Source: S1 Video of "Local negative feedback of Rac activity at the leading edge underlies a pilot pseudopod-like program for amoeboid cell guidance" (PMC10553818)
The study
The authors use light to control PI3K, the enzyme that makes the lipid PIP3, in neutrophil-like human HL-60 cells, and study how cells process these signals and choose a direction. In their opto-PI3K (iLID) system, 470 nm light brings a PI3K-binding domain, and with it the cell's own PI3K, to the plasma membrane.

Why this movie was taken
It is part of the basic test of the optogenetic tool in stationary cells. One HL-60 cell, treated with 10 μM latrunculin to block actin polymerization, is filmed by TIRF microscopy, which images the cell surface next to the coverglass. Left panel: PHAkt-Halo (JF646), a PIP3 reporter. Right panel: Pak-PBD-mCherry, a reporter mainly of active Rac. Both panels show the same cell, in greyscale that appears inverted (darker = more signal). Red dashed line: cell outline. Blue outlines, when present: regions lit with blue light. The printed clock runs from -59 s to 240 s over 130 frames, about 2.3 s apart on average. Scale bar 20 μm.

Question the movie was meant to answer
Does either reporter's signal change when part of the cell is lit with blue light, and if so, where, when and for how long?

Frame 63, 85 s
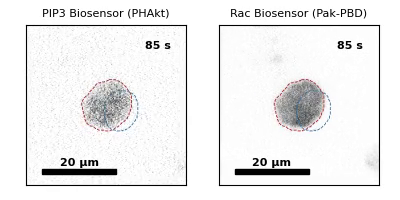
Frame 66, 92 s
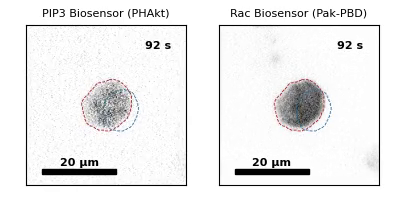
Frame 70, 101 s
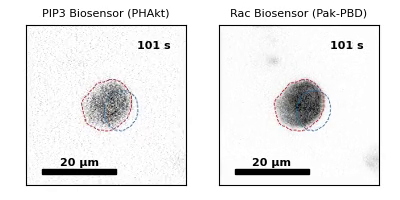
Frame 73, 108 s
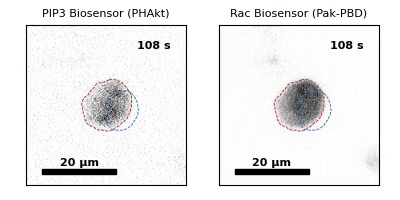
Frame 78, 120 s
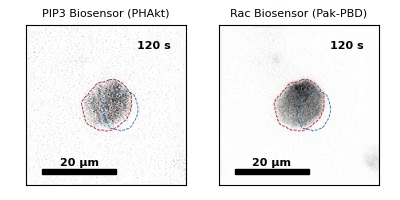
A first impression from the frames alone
The Rac maximum moves out of the light into neighbouring unlit membrane. Seen: Pak-PBD is densest in the lit overlap at 101 s and straddles the inner light boundary at 104 s. By 120 s it is strongest at the unlit flank, while the lit interior is paler. The flank patch weakens by 129 s. At the first site the peak also shifts from the outer rim toward the inner light limit between 41 and 60 s. Inference: a front of Rac activity may travel away from membrane where inhibition has accumulated, as an excitable or activator-inhibitor system would do, here with actin assembly blocked. Plain diffusion from a lit source should flatten the peak, not put the maximum outside. It moves toward one flank only, so local contact with the glass or local PIP3 could also explain it.

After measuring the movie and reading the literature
Rac peak drifts just outside the lit patch
In one actin-blocked cell, Rac activity faded inside the lit patch while PIP3 stayed high there, and peaked 10–20 s later in neighbouring dark membrane; late PIP3 arrival plus local Rac shut-off accounts for the timing but not for the full height.

In 1 of 3 local light episodes, in two latrunculin-treated cells, the Rac maximum clearly left the light. The cause cannot be settled here: there is no membrane marker and no map of the blue light.

At this cell's second site the Rac reporter first brightens inside the light. Its raw maximum crosses the border at about 103 s and sits 1–2 µm outside at 118–122 s, fading by about 131 s. As fold change, unlit flank exceeds lit core from 113 to 131 s, by 0.64 at 122 s. That part is seen. In fold change, however, the single highest place is the light border, and the shift claimed at the first site is not a steady movement.

PIP3 is not confined to the light. On the upper flank it arrives late, reaching about 2.5-fold at 120 s. Rac adapts: in the core it falls while PIP3 holds, and later does so on the flank. A local rule, PIP3 turning on Rac and Rac building its own inhibitor, fitted on lit rows only, predicts upper-row peak times to 2–5 s, against 11 s for no shift. Letting Rac diffuse and amplify itself adds 0.005 to R2; synthetic strong fronts gave 0.48 or more, but a weak one only 0.025. A strong front is therefore unlikely and a weak one open.

Several measurements oppose the local reading. It makes flank and core equal, whereas 2.88 against 2.47 was observed. Its inhibitor time constant ran to the bound, against a published recovery half-time of 89 s. Slow PIP3 rises should evoke less Rac, not more. The upper edge of the contact moved 1–1.5 px as the patch faded, PIP3 dropped at the lower edge inside the light, and peaks also ran bottom to top at the first site, so a peculiarity of this cell may contribute.

In S5 Rac peaks later farther from the light, but the outside never clearly exceeds the inside.

The paper reports transient Rac under sustained PIP3, local inhibition, and Rac in unlit halves. For this cell it plots only PIP3, collapsed along the relevant axis. The nearest opened work shows broader Cdc42 spread under latrunculin. I read the event as a mostly expected consequence of the paper's mechanism, with an unexplained excess in one cell. Many cells, varied spots and a membrane marker would decide.

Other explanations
1. Weakly self-amplifying (excitable) Rac front, about 19%. For: ordered phases at about 0.6 µm/s, flank Rac above the local prediction by about 0.45. Against: a strong front is disfavoured by the positive control, PIP3 is already on the flank, lower flank does not join, 1 of 3 episodes.

2. Rac activity or reporter spreading farther than PIP3 without excitability, about 11%. For: Fig 3C unlit half reaches Rac about 1.6 with PIP3 about 1.15, read by eye; latrunculin-A broadens Cdc42 responses. Against: diffusion alone cannot put the maximum outside, and adding it did not improve the fit.

3. Contact or TIRF change, about 8%. For: upper edge moves 1–1.5 px at 113–127 s; PIP3 falls at the lower edge inside the light. Against: on the flank Rac falls while PIP3 holds at 118–131 s. Not testable without a membrane marker.

4. Stray light or misplaced outline as sole cause, about 2%. PIP3 is higher in the core than on the flank in nearly every frame, so light is not centred on the flank; weak stray light could still supply flank PIP3.

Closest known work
Nearest: PMC8595684 (opened): in latrunculin-A-treated PLB-985 cells a local opsin pulse gives Cdc42 activation extending more than 8 µm, restricted in controls; it also cites travelling Cdc42 waves when actin is depolymerized. Differs: Cdc42 FRET, receptor input, pulses of seconds; the passages read describe spread, not a maximum displaced outside the light.
- PMC10553818 (source, opened): same cells and reporters; transient Rac, local inhibitor, Rac in unlit half. Differs: no two-dimensional Rac timing.
- PMC12874148 (opened in passages): models Town and Weiner's data; Rac-inhibitor model can give travelling Rac waves round the edge. Differs: one-dimensional edge; latrunculin fits drop space.
- PMC6432713 (search opening only, not opened): excitable Ras in Dictyostelium.
What is left as new: in one cell, the Rac maximum moves just outside a continuing PIP3 stimulus.

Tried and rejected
- Linear, non-adapting PIP3-to-Rac relation: train rms 0.32 v 0.20 with adaptation, lit-core peak predicted at 150 s instead of 99 s; rejected.
- Isotropic outward wave: Spearman of peak time with distance from light -0.04; rejected.
- First S5 spot mask was wrong (13,208 of 15,505 cell pixels); numbers discarded, redone with a fitted circle.
- Peak shift at the first site as stated: raw peak did not move.
- Saturation: excluded.
- Weak positive control (autocatalysis 0.6) was barely detected, so "no front" is not claimed.

